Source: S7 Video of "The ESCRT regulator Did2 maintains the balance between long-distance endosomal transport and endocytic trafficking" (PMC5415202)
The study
The authors delete did2, which encodes a regulator of the ESCRT membrane-remodelling machinery, and use live fluorescence imaging of hyphae to test what this does to endosomes, their cargo and delivery to the vacuole.

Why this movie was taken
It follows a vacuolar cargo protein in living hyphae. Both strains express Prc1, a vacuolar protease (carboxypeptidase), fused at its C-terminus to the red fluorescent protein mCherry. There are two panels: top, hypha with the wild-type did2 allele (wt); bottom, hypha lacking did2 (did2Δ). The frames look like inverted greyscale, so dark means more mCherry signal. Hyphae were filmed about 6 h after filamentous growth was induced. Exposure was 150 ms per frame, about 150 frames; the printed clock is in seconds and runs from 0 to about 22 s. Playback is 5 frames/s. Scale bar 10 µm. The paper notes that an empty area on the left of the matching kymographs is the nuclear region; the movie may show a wider field.

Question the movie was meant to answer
Where is the Prc1-mCherry signal in the hypha, how does it behave over time, and does either differ between the two strains?

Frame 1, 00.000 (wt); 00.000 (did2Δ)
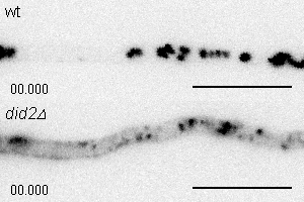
Prc1 is a soluble protease whose home is the vacuole. In yeast, its counterpart carboxypeptidase Y passes from ER to Golgi, where a receptor sorts it to endosomes, and it enters the vacuole as endosomes mature and fuse with it. ESCRT-III drives membrane into the endosome lumen during this maturation, and Did2 helps the ATPase Vps4 take ESCRT-III apart for reuse. In *Ustilago* hyphae, early endosomes also shuttle over long distances on microtubules, driven by kinesin-3 and dynein. Cargo trapped in those carriers should therefore move, whereas cargo delivered to vacuoles should stay largely in place. The movie tests this.

At the start, the wild-type hypha holds Prc1-mCherry in large, intense compartments strung along its axis, probably vacuoles, with almost no signal in the cytoplasm between them. One stretch of about 11 µm lacks them and may be where the nucleus excludes vacuoles.

The did2Δ hypha still concentrates some Prc1 in a few clusters, but much of it sits in small puncta and a haze that fills the cell and strengthens along parts of its edge. Delivery looks incomplete rather than abolished. The puncta could be endosomes and the haze ER or peripheral material, although different contrast scaling could exaggerate it. Motion cannot be judged yet.

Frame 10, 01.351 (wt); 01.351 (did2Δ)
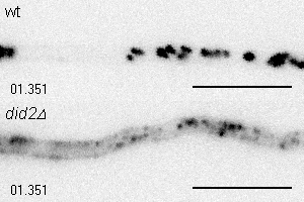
Both hyphae already carry some Prc1 on fast-moving carriers. In wild type, a very faint punctum sits inside the long gap, pauses for about 0.4 s, then runs roughly 2 µm along one side of the hypha toward the vacuoles at the gap's far end, at about 2 µm/s. That speed is typical of *Ustilago* early endosomes, so it may be one carrying a little Prc1, although a secretory carrier could move similarly. The stretch therefore excludes vacuoles but not traffic, as expected if microtubules pass beside a nucleus. Nearly all wild-type Prc1 stays in the large compartments, which jostle by less than half a micrometre. A small lobe becomes distinct beside the gap, without proving fission.

In did2Δ, a punctum runs about 3 µm toward the bend within a second, leaving the streak in the long, hazy stretch. A brighter pair midway to the bend draws together and moves more than 1 µm the other way, so traffic is bidirectional. The largest cluster loosens into a row of puncta and a separate spot, probably several small compartments. An isolated punctum beyond it fades after 0.9 s, perhaps by leaving focus. The haze persists.

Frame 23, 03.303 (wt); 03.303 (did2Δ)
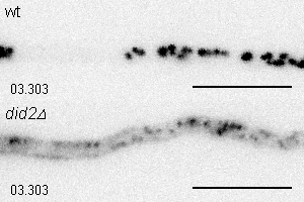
The did2Δ hypha sends a strongly labelled Prc1 carrier on a sustained run. From about 2.25 s a compact punctum leaves the inner end of the long, hazy stretch and travels roughly 1.8 µm away from the bend in a second, close to early-endosome speed. Just before, the body formed by the paired puncta reverses and sends a punctum about 1.3 µm toward the bend. Opposite directions on one stretch suggest opposing motors, probably kinesin-3 and dynein, or microtubules of mixed polarity. The largest cluster draws together again, while the haze persists.

In wild type, the faint carrier keeps crossing the gap, covering a further 2–2.5 µm before it is lost near 2.5 s. It holds far less Prc1 than the vacuoles, fitting a small pool in transit beside a large delivered store.

Wild-type vacuoles shift without dispersing their Prc1. After about 2.4 s the large compartment beyond the lone vacuole resolves into two rows, then at least three lobes, and one moves about 0.7 µm toward the lone vacuole. It was probably several vacuoles in contact, or one lobed vacuole, tugged by motors or flow; fission cannot be excluded.

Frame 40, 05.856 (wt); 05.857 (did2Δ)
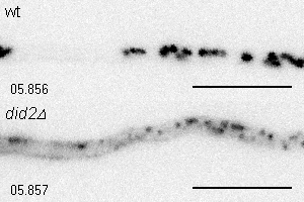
A moving did2Δ carrier meets another Prc1 compartment, and the two become one compact body. The carrier slows as it comes alongside a smaller punctum that has moved ahead of it; the two lie side by side until about 4.2 s, then cannot be separated. Fusion or tight docking would both look like this. The joined body moves on, so the carrier covers about 1.5 µm in this interval toward the small cluster at the other end of the hazy stretch. Its average of 0.6 µm/s includes the stall and says little about motor speed. From about 4.8 s a second carrier leaves the largest cluster and runs some 2 µm away from the bend, near 2 µm/s, toward a punctum that has barely shifted. Fast and nearly static Prc1 compartments therefore coexist. The largest cluster separates again into a spot and a short bar, while the haze remains.

In wild type, the splayed lobes beyond the lone vacuole pack together again, except for one that lines up with the next compartment. This reversible regrouping favours vacuoles in contact over fission, though fusion is unresolved, and no large compartment travels away.

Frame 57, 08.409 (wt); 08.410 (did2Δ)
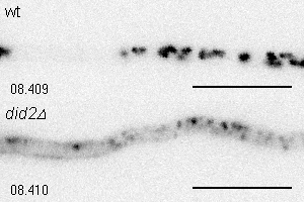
Small fast carriers now reach compartments that have stopped or barely move. In did2Δ the followed carrier advances about 0.5 µm by 6.3 s, then parks for two seconds, as if it had lost its motor or been tethered. A weaker punctum comes from the bend side at about 2.5 µm/s and reaches it near 7.0 s; from 7.5 s a similar punctum leaves on the opposite side and goes about 1.5 µm farther. The same vesicle may have passed, or a brief contact may have exchanged material; the movie cannot tell. Beyond the largest cluster, the running carrier meets the nearly static punctum at about 6.0 s. A spot then continues about 0.5 µm in the same direction before weakening, which again suggests passage or transfer. Within the largest cluster, Prc1 draws into a bar across the hypha by 6.3 s and then a compact spot.

Wild-type vacuoles open up at their contacts. A small lobe again parts from the compartment bordering the long gap, and the lobe that had lined up with the far-end compartment separates from it by 7.5 s. These could be fission or untethering, but the pieces stay close together.

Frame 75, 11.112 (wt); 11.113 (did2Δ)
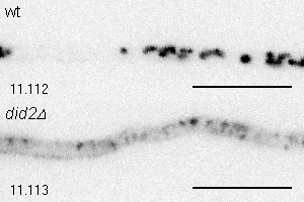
Wild-type Prc1 moves in two very different ways. The elongated compartment nearest the long gap holds still until about 9.8 s, then travels roughly 1.2 µm away from the gap, mostly at about 1 µm/s, until it abuts the next cluster. Its small lobe stays behind, so the two are now separate, though whether by fission or lost tethering is unknown. A motor probably pulled the compartment. At nearly the same time, a very faint punctum appears beside that lobe and runs the opposite way into the gap. It covers more than 4 µm by 11.1 s at about 3.4 µm/s, so only active transport explains it. It probably carries a trace of Prc1 on a shuttling vesicle; whether it came from the vacuole is not visible.

In did2Δ, the followed carrier stays parked. A punctum leaves the neighbouring streak at about 9.5 s and moves nearly 2 µm toward it in under a second, then stops short. Nearer the bend, one spot holds position while its neighbour brightens by about 9.8 s and then releases a weak punctum that moves nearly 2 µm away from the bend by 11.1 s. The haze persists.

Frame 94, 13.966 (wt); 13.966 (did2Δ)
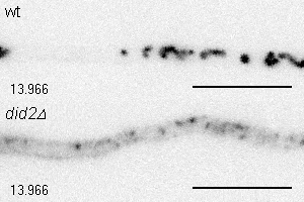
Wild-type vacuoles make contact without necessarily merging. The compartment that had just travelled up to its neighbouring cluster shortens within about half a second into a compact, two-lobed body, leaving a gap of roughly 0.7 µm. It may have rotated or folded, but a piece could also have joined the cluster. The faint carrier completes its crossing, having covered about 9 µm in 2.7 s when it reaches the vacuoles at the far end of the gap near 12.4 s. Its signal is lost against theirs, so arrival is clear but delivery is not. Beyond the lone vacuole, the splayed compartments hold until about 12.6 s, then pack together while a thin curved arm reaches the far-end compartment, either a tubular vacuole or small vacuoles in line.

In did2Δ, a punctum runs about 2 µm away from the bend from 12.6 s at roughly 1.5 µm/s and is one of the two that stand out by 13.97 s; the other only drifts. From about 13.4 s a weak punctum leaves the side of the parked carrier and heads toward the bend near 2.5 µm/s. The carrier itself stays, so this could be budding or a passing vesicle. The haze persists.

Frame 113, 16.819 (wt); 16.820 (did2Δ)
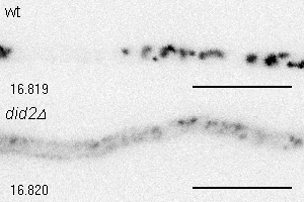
The parked did2Δ carrier starts again, now in reverse. It has stayed within about half a micrometre since roughly 6.3 s, so it can be recognised as the compartment that earlier moved away from the bend. It now moves about 1.7 µm toward the bend, fastest at 14.4–14.9 s and after 16.4 s, at 1 µm/s or slightly more, with slow creep between. Reversal after a long pause suggests that it can recruit opposing motors, or that its tether was released, and it is less compact by the end. The weak punctum that left its side continues toward the bend until about 14.6 s. Another, nearer the bend, runs about 3 µm at roughly 3 µm/s from 15.2 s and joins a brighter spot by 16 s. The largest cluster resolves into separate puncta.

Wild-type vacuoles keep changing neighbours. By 14.4 s the curved arm no longer joins the dense group to the far-end compartment, favouring small vacuoles in line, although a tube could have broken. From about 15.3 s a small punctum leaves the edge of the large cluster and moves roughly 0.8 µm toward the two-lobed body, by budding or release. The lone vacuole approaches the dense group by about 0.6 µm without touching.

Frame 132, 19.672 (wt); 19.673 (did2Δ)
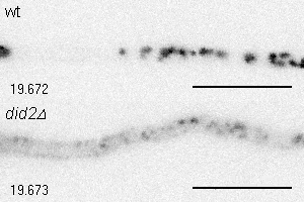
Wild-type vacuoles again loosen their contacts without scattering their Prc1. The dense group beyond the lone vacuole stays packed until about 17.7 s, then opens into a compact upper lobe and an elongated lower one by 19.2 s. This repeats the splaying seen near 3 s, which favours small vacuoles that repeatedly pack and loosen over one vacuole dividing. The small punctum beside the large cluster ends about 0.5 µm closer to it, nearly touching, so it may have been tethered rather than released. The arched compartment resolves into a dense piece and a weaker one, perhaps two vacuoles in contact.

In did2Δ, the followed spot advances another 0.7 µm or so toward the bend by about 17.3 s, then hardly moves, again stop-and-go. A punctum farther along becomes distinct by 17.7 s and persists. Prc1 at the far end gathers into one compact body by 17.3 s, then loosens or defocuses near 19.7 s. The haze remains, so no bulk delivery is visible.

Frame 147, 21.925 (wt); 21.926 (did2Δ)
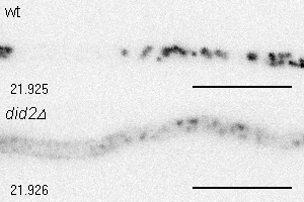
Wild-type vacuoles end the movie still making and loosening local contacts, with their Prc1 held in discrete bodies. The small punctum that had nearly docked on the large cluster stands clear again by about 20.7 s but stays within roughly 0.7 µm, so loose tethering fits better than completed fusion. The weaker piece of the arched compartment condenses beside its denser partner. No carrier can be seen in the long gap now.

In did2Δ, the two puncta at the bend barely move, nor does the followed carrier, but a weak punctum between them runs about 2 µm away from the bend from 19.7 s, near 2.5 µm/s, and joins a stationary spot by 20.6 s. The largest cluster tightens, then loosens, while the far-end body weakens, perhaps through focus.

Over 22 s, wild type stores nearly all its Prc1 in vacuoles, with two faint carriers crossing the gap; did2Δ spreads it over puncta and haze, and many of its puncta run both ways. Slowed ESCRT-III recycling may leave Prc1 in motile endosomes that mature poorly, but one hypha per strain without compartment markers cannot establish that.

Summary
Prc1 normally reaches the vacuole as endosomes mature and fuse with it; from other work, Did2 supports this by helping Vps4 release ESCRT-III (PMC2884189). The wild-type hypha keeps nearly all its Prc1 in intense bodies, probably vacuoles, separated by a long, possibly nuclear stretch without them. These bodies are locally dynamic: the group beyond the lone vacuole splays by 3.3 s, repacks by 5.9 s and again by about 14 s, then loosens by 19.2 s, and the compartment nearest the gap moves about 1.2 µm between 9.8 and 11.1 s. Two very faint carriers also run through the gap, over 4–5 µm at about 2 µm/s (0–2.5 s) and about 9 µm at 3.4 µm/s (9.7–12.4 s).

The did2Δ hypha spreads Prc1 between puncta, loose clusters and a haze that persists to 21.9 s. Many puncta run both ways. The most prominent leaves the inner end of the hazy stretch at 2.25 s, meets another punctum, has moved about 4 µm by 6.6 s, parks until 14.3 s, then reverses by about 2.4 µm by 17.3 s. Both hyphae lose roughly half their signal, probably by bleaching, so fading does not show delivery or degradation.

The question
The movie answers location clearly for these two hyphae: wild-type Prc1 is concentrated in discrete vacuole-like bodies, whereas did2Δ Prc1 is divided between small puncta, clusters and haze (0.0, 11.1 and 21.9 s). It also answers behaviour in part. Most wild-type signal stays in place or shifts locally, and only faint carriers run far. In did2Δ, a visibly larger share moves in directed runs of about 2–4 µm at roughly 1.5–3 µm/s (0–1, 2.25–3.3, 4.8–6.8, 13.4–14.6, 15.2–16.1 s), interrupted by pauses and reversals. These speeds fit early endosomes, so Prc1 retained in motile endosomes is a reasonable reading. One hypha per strain, no compartment markers, saturated wild-type vacuoles that could hide carriers, and possible differences in display scaling mean the movie cannot identify the compartments or measure delivery.

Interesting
1. Wild type also has a little Prc1 on fast carriers (0–2.5 and 9.7–12.4 s), which cross the stretch that vacuoles avoid. They could be endosomes in transit, with did2Δ enlarging a normal pool rather than creating a new one. I am confident of the runs, but unsure of the carrier. Two-colour imaging of Prc1 with Rab5a and Rab7 in both strains, with matched exposure and display, would test this.

2. did2Δ carriers repeatedly reach other Prc1 compartments: two become one body by 4.5 s, a punctum reaches the parked carrier near 7.0 s and one leaves on the other side from 7.5 s, and another joins a spot by 16 s. This could be fusion, brief contact or passing. Confidence in the encounters is moderate and in their outcome low. Photoactivating lumenal Prc1 in one compartment, with a membrane marker, would show whether contents mix.

3. The did2Δ haze strengthens along parts of the cell edge, notably at 0.0 and 3.3 s. Prc1 could be held in peripheral ER or secreted; yeast sorting mutants secrete carboxypeptidase Y. I am confident of the pattern and unsure of its source. ER and plasma-membrane markers, and immunoblots for Prc1 in medium and cell wall, would test this.

